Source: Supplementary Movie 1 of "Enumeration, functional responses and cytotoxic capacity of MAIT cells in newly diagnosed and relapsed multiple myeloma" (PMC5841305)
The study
The authors count and test MAIT cells, T cells that recognise vitamin B-related antigens presented by the molecule MR1, in myeloma patients. They also ask how MAIT cells expanded in culture from healthy donor blood behave towards myeloma cell lines.

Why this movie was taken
It is the low-magnification overview of a live co-culture. Purified human MAIT cells, loaded with the calcium dye Fluo-4 (green, brighter when calcium rises), were mixed 1:1 with unlabelled RPMI-8226 human myeloma cells. The medium contained the antigen 5-OP-RU (100 nM) and propidium iodide (red, enters cells whose membrane has become leaky). Grey is brightfield/DIC. Single panel, confocal microscope, 37 °C. The printed clock (h:min:s) runs from 00:00:00 to 04:59:20. The methods give one image every 20 s, but the clock and number of distinct frames suggest about 40 s. No scale bar.

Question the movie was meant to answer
When antigen is present, do the MAIT cells show calcium signals, and when, and what happens to the myeloma cells over the same period?

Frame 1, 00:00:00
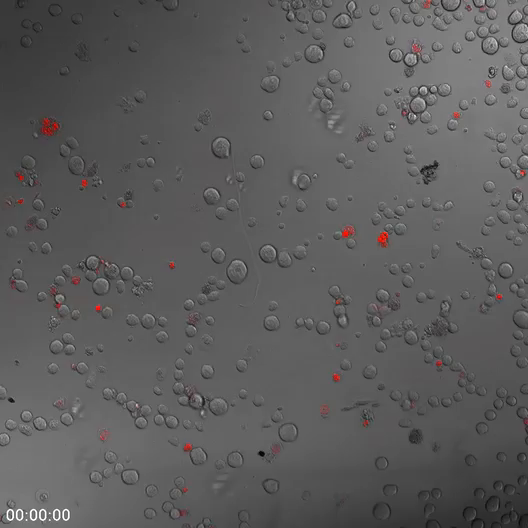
Two human cell types share this dish: MAIT cells, which are T cells primed to kill, and RPMI-8226 myeloma cells, their potential targets. In other work, 5-OP-RU is captured by MR1, held mostly inside the cell until ligand binds, and the complex then moves to the surface over minutes to hours. A MAIT receptor that recognises it triggers IP3 production, release of calcium from the ER, and calcium entry through the plasma membrane. Fluo-4 reports that rise, which helps drive release of perforin and granzymes. Propidium iodide marks the later loss of membrane integrity in any cell, so it shows death but not its cause.

At the start, the MAIT cells appear to be at resting calcium: almost no Fluo-4 signal is visible, so they cannot be picked out by dye. The larger round cells are probably myeloma and the many smaller ones probably MAIT cells, though sizes may overlap. Most are smooth, round and intact, and many already touch in chains and small groups, so contact alone has not produced an evident calcium signal. Scattered propidium iodide-positive cells and granular remnants were already dead or leaky at the first image, probably from culture and handling. They set the baseline against which new deaths must be counted.

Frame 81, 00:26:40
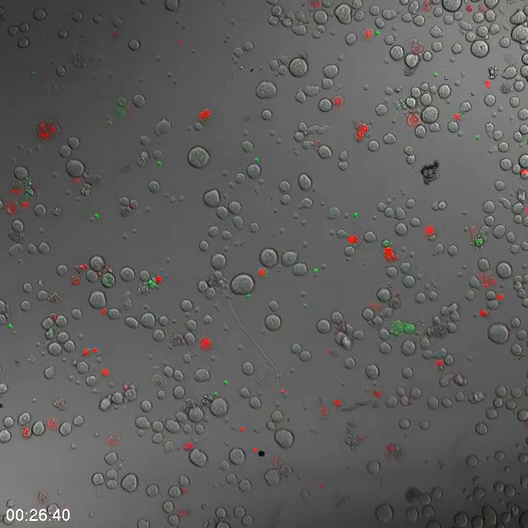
Some cells are losing control of calcium and then losing their membranes. The clearest is a small cell lodged between large, probable myeloma cells near the centre: strongly Fluo-4-positive by about 9 minutes and still so at 17, it takes on propidium iodide by 22 and shows mainly that now. A cell in the cluster beside a large cell toward the upper right follows the same order. Fluo-4 loading suggests these are MAIT cells, though dye leaked to neighbours could mislead.

Calcium held high until the membrane fails suggests injury or death rather than the transient or oscillating signal typical of T-cell activation; overactivation is possible. Fluo-4 also lights granular remnants and specks far smaller than cells, probably leaky debris and shed vesicles. Most intact small cells stay dim, so antigen has not produced a population-wide response. New propidium iodide-positive cells exceed the baseline, but most large cells remain intact, so myeloma killing is not yet evident.

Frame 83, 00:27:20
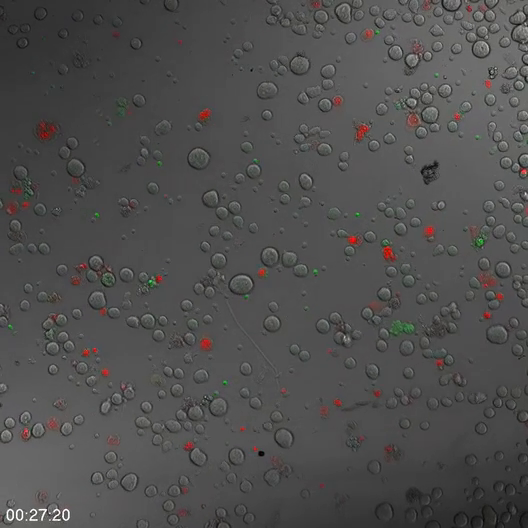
The co-culture did not visibly change state over these 40 s: no intact cell clearly turns on Fluo-4, and no new cell clearly takes up propidium iodide. The interval is still informative, because in other T cells receptor-triggered calcium can rise within seconds to tens of seconds, so a synchronous MAIT response should have shown here.

Several intact, smallish round cells carry a faint, even Fluo-4 signal that holds steady. They are probably loaded MAIT cells near resting calcium, though a modest sustained rise cannot be excluded without their starting level. The strong signal stays in the same granular remnants and specks, including the clump beside a propidium iodide-positive remnant toward the right, which fits dye held in damaged material better than signalling. The large, probable myeloma cells stay round and exclude propidium iodide, including those touching smaller cells, so contact has brought no visible lysis in this interval.

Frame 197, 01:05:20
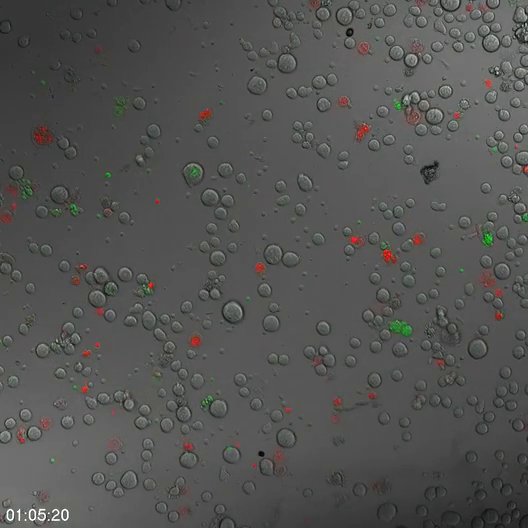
Damage is still building slowly, cell by cell, and antigen has not switched the MAIT cells on together. The new event is at a large, probable myeloma cell left of centre in the upper half: from about 0:32 a patchy Fluo-4 signal appears over its body and grows until about 1:00, while the cell stays round and excludes propidium iodide. Myeloma cells were not loaded, and the patch is about half the large cell's width, the size of a small cell. A loaded MAIT cell lying under or against it with rising calcium is therefore the likeliest source; dye-bearing debris on or inside it remains possible. Nothing here ties the rise to antigen.

In the upper-right clusters, a few small cells turn from smooth to granular and blebbed without clear propidium iodide uptake. This suggests apoptosis, in which the membrane can stay sealed early on; their identity is unknown. Several granular clumps brighten in Fluo-4, probably as calcium from the medium reaches retained dye. Propidium iodide-positive cells are mostly the earlier ones, and most large cells remain intact, so myeloma killing is still not evident.

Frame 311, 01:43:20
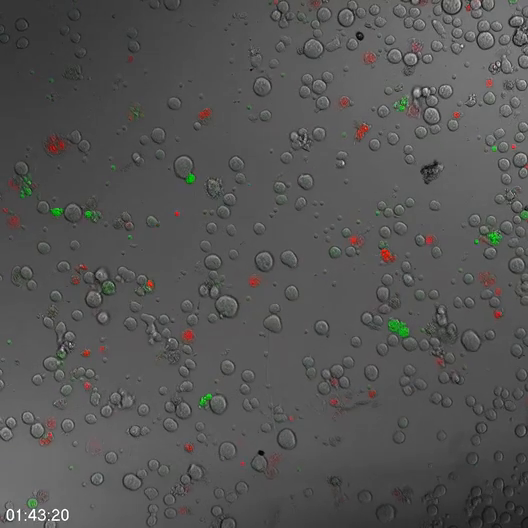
The co-culture now shows a stable pair of a probable MAIT cell and its target, and loses a probable myeloma cell beside them. The Fluo-4 patch over the flagged large cell moves to its edge, roughly doubles in signal between about 1:20 and 1:25, and by 1:43 is a smooth, round small cell clinging to the large one, which is drawn to a point at the contact. A MAIT cell holding on with high calcium fits this best. The large cell stays intact.

The next large cell in the column to its right roughens from about 1:28 and is fully blebbed by 1:37, without propidium iodide uptake or Fluo-4 brightening, which suggests apoptosis with a still-sealed membrane. At about 1:16 a thin, dim cell or process bridges to it from the flagged cell, and a small body then sits on its rim until about 1:26. Contact killing by granzymes is therefore plausible, but spontaneous death looks the same. A group of small cells in the upper middle also turns granular.

One isolated small cell to the lower left brightens evenly between about 1:26 and 1:30, then fades from about 1:40 while intact. This fits a reversible calcium rise in a MAIT cell, though its trigger is unknown. Most small cells remain dim, so there is still no population-wide antigen response.

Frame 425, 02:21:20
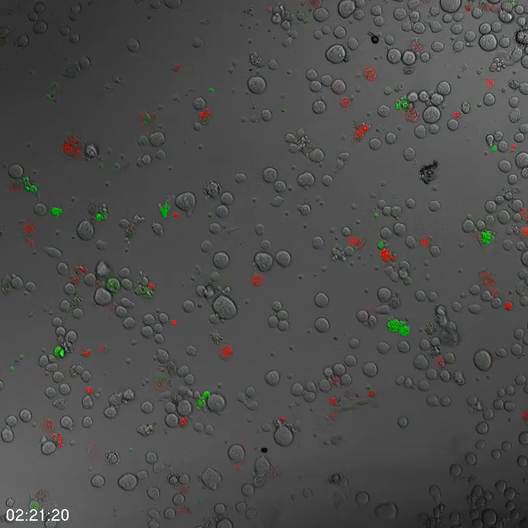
One probable MAIT cell loses control of calcium while most others stay near rest. In the blebbing clump at the lower left, a small cell brightens in Fluo-4 between about 1:49 and 2:02, then stays bright to 2:21 without taking up propidium iodide. Sustained antigen-driven calcium entry is possible, but the blebbed neighbours and lack of visible recovery make injury more likely.

A cell beside the large propidium iodide-positive remnant further up becomes dense and granular from about 2:02, still excluding propidium iodide, which suggests another apoptosis. The probable myeloma cell that blebbed earlier also still excludes it some 45 minutes on, supporting apoptosis over rapid lysis, though not showing who caused it.

The flagged large cell survives. Its small Fluo-4-bright partner stays smooth and attached until about 2:03 as the pair turns, then becomes angular and ragged from about 2:08, still without propidium iodide. Some 40 minutes of high calcium at a contact fits sustained MAIT signalling; the later raggedness could be spreading or the MAIT cell's own injury. Most large cells remain intact, so widespread myeloma killing is still absent.

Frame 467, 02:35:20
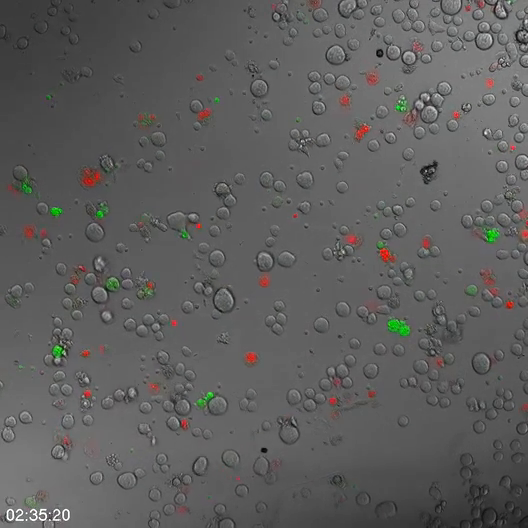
The flagged large cell is losing its resting shape while its Fluo-4-bright partner stays with it. By 2:21 it has put out a small projection, and from about 2:24 to 2:28 it arches into one stalk towards the partner and one arm ending at a small round body, staying smooth and excluding propidium iodide. A probable myeloma cell pulled by attached cells, or contracting early in death, would look like this; active crawling is also possible. The partner's signal then shrinks, from falling calcium, dye loss or focus.

The isolated small cell whose calcium rose and recovered around 1:30 shrivels and blebs between about 2:22 and 2:28, so recovery did not secure its survival. Another large cell, lower in the middle, separates from the small cells touching it and rounds up intact, so that contact brought no visible killing.

In the left cluster, a smooth round cell roughly doubles its Fluo-4 signal between about 2:11 and 2:35 without propidium iodide, which fits a sustained MAIT calcium rise. In the lower-left clump, the bright small cell's signal becomes granular without recovering, which strengthens the injury reading there. By 2:32 one intact small cell at the right also shows an even Fluo-4 rise; most others stay dim.

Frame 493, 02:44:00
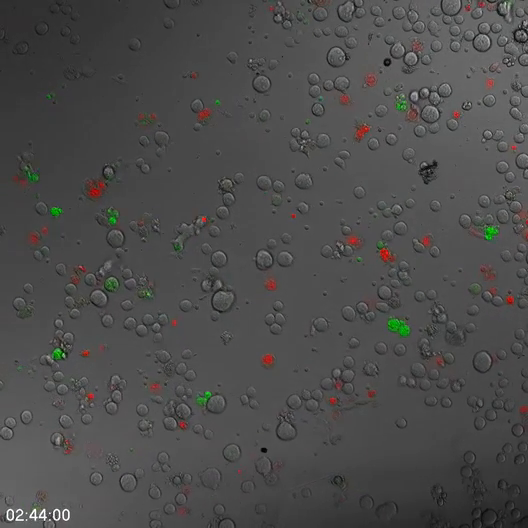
The flagged large cell is being drawn out and is starting to break up. Its smooth body narrows from about 2:38 and stretches into a lobed column by 2:43, between its Fluo-4-bright partner at one end and small rounded bodies with a propidium iodide-positive speck at the other. The partner's Fluo-4 dims over the same minutes. In a myeloma-sized cell long held by a calcium-high small cell, lobes budding from the surface fit early apoptosis, possibly after a lytic hit. Mechanical pulling or active crawling by another cell type is not excluded; propidium iodide stays confined to the speck.

Elsewhere, an isolated large cell at the lower right of centre, probably myeloma, turns from smooth to blebbed between about 2:38 and 2:43 without taking up propidium iodide. No cell visibly touched it, so this apoptosis-like death gives no support to direct contact killing.

The intact small cell at the right is already losing its Fluo-4 signal by 2:44, so its calcium rise is not holding, or dye is leaking. Most small cells stay dim and most large ones intact, showing neither synchronous antigen signalling nor widespread myeloma killing.

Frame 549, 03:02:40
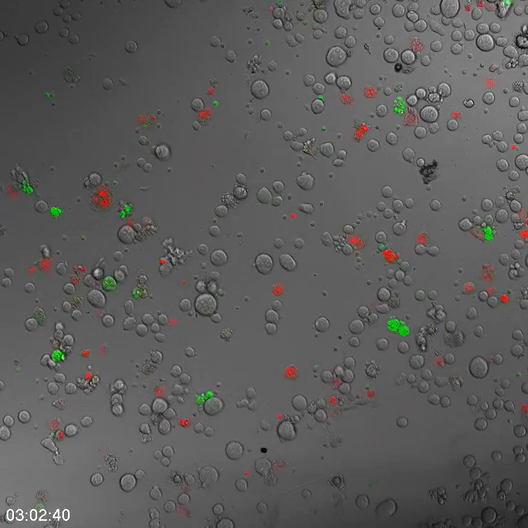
The flagged large cell breaks apart. Between about 2:44 and 2:48 its stretched, smooth body collapses into a cluster of blebs, which keeps shifting to 3:02 while propidium iodide stays confined to an attached speck. This fits apoptosis into still-sealed fragments, about 80 minutes after the calcium of the attached small cell rose sharply. In companion close-ups from this study, a small Fluo-4-loaded cell attaches to a large cell that blebs within about half an hour, so MAIT killing is plausible here; the longer delay leaves the cause unproven.

The Fluo-4-positive small cell at the right proves to have been dying. It can be followed as its signal fades and its outline roughens from about 2:44, and it takes up propidium iodide from 3:00. Its calcium rise was therefore a step towards membrane failure.

A second irregular, elongated cell, beside the round Fluo-4-positive cell in the left cluster, changes shape too and looks rounder by 3:02. That Fluo-4-positive neighbour stays bright and excludes propidium iodide, so its calcium is sustained without visible lysis. Just below the flagged cell, a large, probable myeloma cell stays smooth despite several attached small cells. Most large cells likewise survive, and most small ones remain dim.

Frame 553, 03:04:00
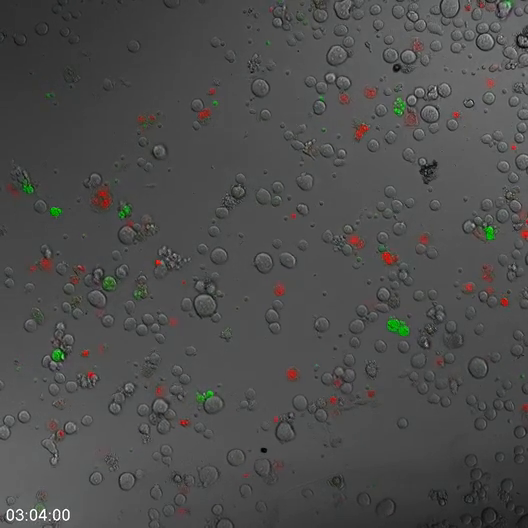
The co-culture does not visibly change its calcium or survival state over these 80 s. No intact cell clearly turns on Fluo-4, and none clearly gains propidium iodide. The round Fluo-4-positive cell in the left cluster stays bright and sealed, so its calcium remains high without a visible return to rest.

A few cells are still changing shape. The blebs of the flagged cell draw into a more compact mass, while the propidium iodide-positive speck and the attached round body shift the same short way. This fits fragments that are still joined and contracting or drifting together, with membranes still sealed. At the lower left, a pear-shaped cell narrows and bends while staying propidium iodide-negative, probably through actomyosin contraction; its identity is unknown.

The large cells with small cells attached still exclude propidium iodide, so contact brings no visible lysis here.

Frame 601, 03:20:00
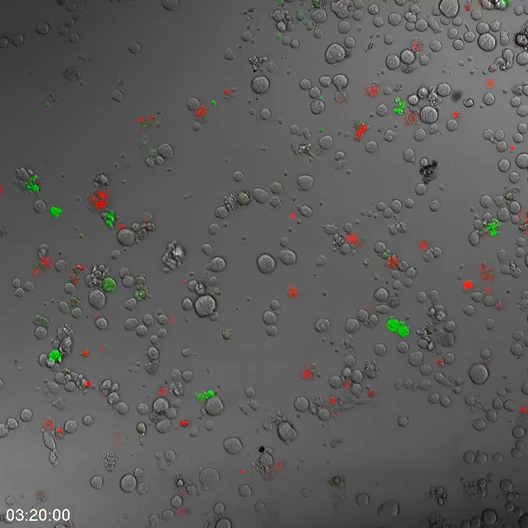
More cells are now dying, mostly by an apoptosis-like route with membranes still sealed. Among small cells, the clearest, at the right of centre, changes from smooth to blebbed between about 3:09 and 3:15 without a preceding Fluo-4 rise or propidium iodide uptake. Small cells beside the round Fluo-4-positive cell at the left, and others above the large propidium iodide-positive remnant, also turn granular by 3:20. Caspase-driven actomyosin contraction would produce this blebbing. MAIT death from overactivation is possible, but stress or spontaneous death fits equally well, and the cells' identity is unproven.

A large, probable myeloma cell beside the small dark speck at the lower middle also starts to die: from about 3:12 it pinches and sheds blebs on the side pressed against a pale, faintly propidium iodide-positive cell. Contact makes killing possible but does not show it.

The fragments of the flagged cell gather into a tight, folded mass, and the propidium iodide-positive speck is no longer visible beside them; detachment or focal drift could explain the loss. The round Fluo-4-positive cell stays bright and sealed. Most large, probable myeloma cells remain smooth, even with blebbing neighbours.

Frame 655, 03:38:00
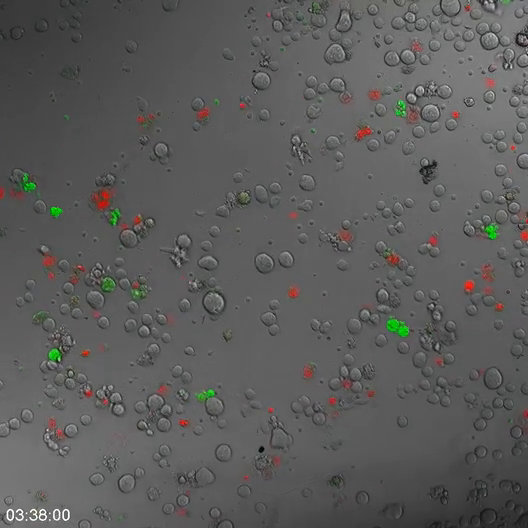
Another probable myeloma cell completes an apoptosis-like death. The large cell beside the small dark speck at the lower middle blebs over its whole surface between about 3:23 and 3:27, without clear propidium iodide entry into its body. A pale cell is pressed against it, but nothing shows who caused the death.

The remains of the flagged cell open from a tight mass into branching projections by 3:38, still sealed. A smooth round cell, blurred above them earlier and in focus by about 3:33, now rests against them. In dying T cells and monocytes, thin string-like or beaded processes separate blebs (PMC4490561), so these projections fit continuing fragmentation better than crawling. The granular group in the upper middle similarly goes from thin spikes to a lobed, elongated form between about 3:26 and 3:35.

At the lower left, the bent pear-shaped cell breaks into a chain of lobes from about 3:32, which suggests blebbing. A few more propidium iodide spots appear or strengthen, mostly near already damaged cells.

The round Fluo-4-positive cell at the left stays sealed and bright. Most small cells remain dim and most large ones intact, so neither synchronous calcium signalling nor widespread myeloma lysis is evident.

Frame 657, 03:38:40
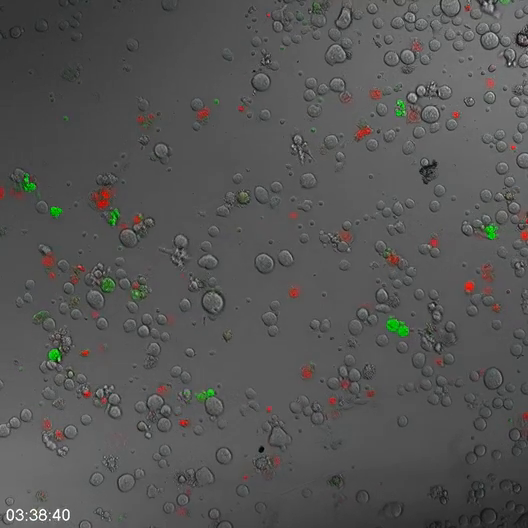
The co-culture's calcium and survival state does not visibly change over these 40 s. No intact cell clearly turns on Fluo-4, and no sealed cell clearly takes up propidium iodide. The round Fluo-4-positive cell at the left remains bright, so its calcium has still not recovered, while the granular Fluo-4 clumps hold steady as expected of dye in damaged material.

The visible activity is mechanical. The branching remains of the flagged cell shift slightly while the smooth round cell stays against them, which supports attachment between them, though not engulfment. The spiky, granular group in the upper middle also redraws its lobes. Both exclude propidium iodide, so this fits contraction and process formation in sealed, dying cells, though active movement of a surviving cell within each group is possible.

The blebbed chain at the lower left keeps its lobes without staining, consistent with apoptosis in a still-sealed cell. Large, probable myeloma cells touching smaller ones remain smooth, so contact brings no visible lysis here.

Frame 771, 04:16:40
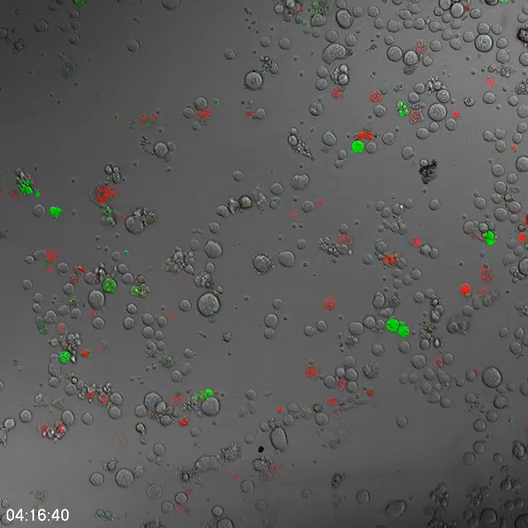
Cell loss is becoming more frequent, and it now includes several probable myeloma cells. An isolated large cell in the lower middle blebs abruptly between about 3:46 and 3:49. The larger of two smooth, paired large cells near the centre roughens from about 4:08 and is blebbed by 4:16. A fairly large oval cell in the upper middle breaks into fragments between about 4:03 and 4:16. None brightens in Fluo-4 or takes up propidium iodide, which fits apoptosis in still-sealed cells. No small cell visibly touched the first two beforehand, so direct contact killing is not supported for them, though an earlier hit cannot be excluded.

The smooth round cell resting on the flagged cell's remains roughens and blebs between about 3:40 and 3:46, leaving a broad, grape-like cluster of lobes, itself still largely unstained.

A round, strongly Fluo-4-positive cell appears at 3:58 beside the propidium iodide-positive remnant at the upper right of centre. Nothing was evident there 40 s before, and it gains signal for a few minutes, then stays bright and sealed to 4:16. A MAIT cell already high in calcium probably settled in; this cannot be timed as antigen signalling. Most small cells stay dim and most large ones intact.

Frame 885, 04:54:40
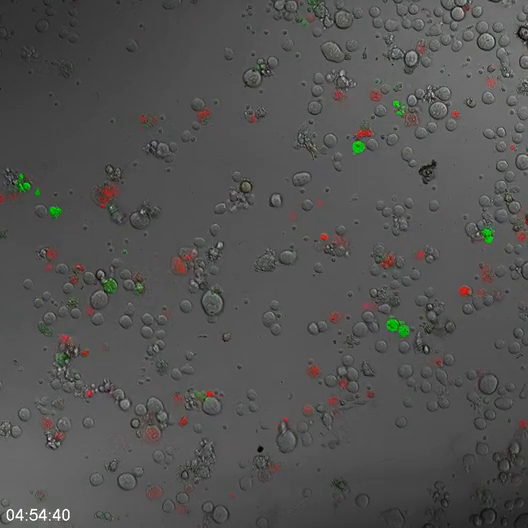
New blebbing and opening membranes now run side by side. The grape-like cluster left by the flagged cell and its companion takes up propidium iodide from about 4:23, and two rounded stained bodies are evident by 4:42. Leakage some 95 minutes after the flagged cell broke up fits secondary necrosis, as expected when nothing clears apoptotic cells.

Beside it, a smooth large cell, probably myeloma, starts blebbing at about 4:30 and is fragmented by 4:40. A thin, dim, elongated cell had reached its edge at about 4:24 to 4:26, so contact killing is plausible but unproven. An elongated large cell at the lower middle also crumbles between about 4:17 and 4:28, and a medium-sized one right of centre blebs from about 4:29, both without a Fluo-4 rise. A large propidium iodide-positive cell is present by 4:36 in the lower-left group around a large smooth cell.

Two Fluo-4-bright sites fade: the injured small cell at the lower left, and the clump on a large cell at the lower middle, which itself stays smooth. Propidium iodide lies beside both, so dye loss is likelier than recovery, though focus may contribute.

The other round Fluo-4-positive cells stay bright and sealed. Most small cells remain dim and many large ones intact: deaths accumulate singly, without synchronous MAIT signalling.

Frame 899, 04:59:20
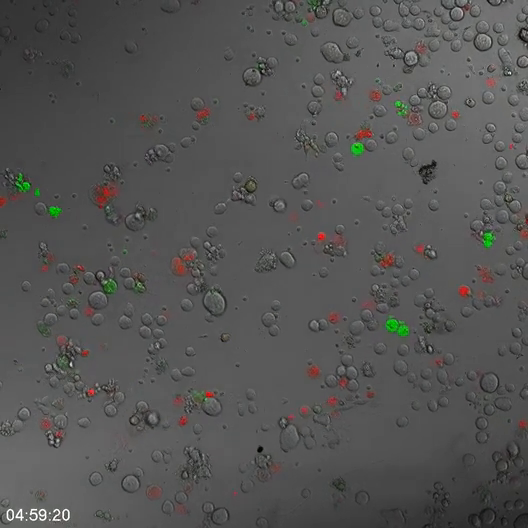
Antigen has not switched the MAIT cells on together by the end of the recording. The round Fluo-4-positive cells in the left cluster, at the right of centre and at the upper right stay bright and sealed, while most small cells remain dim, so calcium is persistently high in only a few.

The abrupt change is in the lower-left group around a large, probable myeloma cell. Between 4:56:00 and 4:56:40 the propidium iodide-positive cell at its edge loses its stain but leaves a pale outline in place, and by 4:57:20 the large smooth cell is giving way to a dark, blurred, compact body. DNA-bound dye would not normally vanish so quickly from a still nucleus, so the group probably tilted out of the focal plane or the nucleus was displaced. Lysis cannot be read from this.

The spiky group in the upper middle fans out thin processes without clear propidium iodide uptake. Its cells have been granular for hours, so processes of dying cells are at least as likely as active crawling.

The fading I assigned to the injured lower-left cell now looks partly focal, because its Fluo-4 dims and returns within minutes. Many large cells remain intact; scattered deaths of unproven cause do not demonstrate antigen-driven myeloma killing.

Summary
In other work, MR1 takes up ligand in the ER and moves to the cell surface (PMC7229755); 5-OP-RU on it engages the MAIT receptor, and the calcium rise helps release perforin and granzymes. Here no population-wide rise appeared. At 0:00 almost no Fluo-4 signal is visible, although many cells already touch and some are already propidium iodide-positive. By about 0:07–0:22 a small cell held high calcium, then lost its membrane, which suggests injury. Large Fluo-4-bright bodies then accumulated one by one, from two at 0:43 to about ten by 1:43, many of them granular remnants.

One sequence resembles a killing contact. A Fluo-4 signal appears on a large cell from about 0:32, sharpens by 1:25 into a small round cell clinging to it, and persists as the large cell deforms from about 2:22 and breaks into blebs at 2:44–2:48; its remains and a companion's stain from about 4:23. At least eight other large or fairly large cells, probably mostly myeloma, blebbed: at about 1:28–1:37, 2:38–2:43, 3:12–3:27, 3:46–3:49, 4:03–4:16, 4:08–4:16, 4:17–4:28 and 4:30–4:40. Most of these deaths fall after 3:10.

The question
The movie answers this partly. A few probable MAIT cells show high calcium. One small cell rises at about 1:26–1:30, recovers by about 1:50 and blebs by 2:28. One at the right rises at about 2:32 and takes up propidium iodide from 3:00. The round cell in the left cluster is faint from 0:27, roughly doubles at 2:11–2:35 and stays bright to the end beside a large cell that survives. No synchronous response is seen. Myeloma-sized cells die singly and more often late, while many survive. Contact precedes some deaths (the Fluo-4-bright partner above; thin, dim cells or processes reaching two others 4–12 minutes before blebbing), but several isolated cells die with no visible contact. Companion close-ups from the study show small Fluo-4-loaded cells on large cells that then bleb, so MAIT killing is plausible. It is not demonstrated here: identities are inferred, focus shifts, and this movie has no antigen-free, MR1-blocked or single-culture control. Weak calcium signals may also be missed.

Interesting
1. The Fluo-4-bright partner stayed on its target for over an hour before break-up. High calcium can thus mark a lasting contact as well as injury (moderate confidence), since other bright cells went on to stain with propidium iodide. Labelled myeloma cells, MR1 blockade and a degranulation reporter would separate these.

2. Blebbing often appears without a Fluo-4 rise, and propidium iodide follows late or never. Stained objects rise from about 22 to 35 in the first 27 minutes, then show no steady increase while blebbed cells accumulate. This probably reflects apoptosis (fairly confident), so propidium iodide alone undercounts death. Annexin V and a caspase-3/7 reporter, with perforin or caspase inhibition, would test route and cause.

3. Dying cells keep changing shape for hours, with branching or beaded processes like those reported when apoptotic leukocytes fragment (PMC4490561). This could be mistaken for motile phagocytes (low to moderate confidence). CD14, CD3 and CD138 staining with a caspase reporter would settle it.

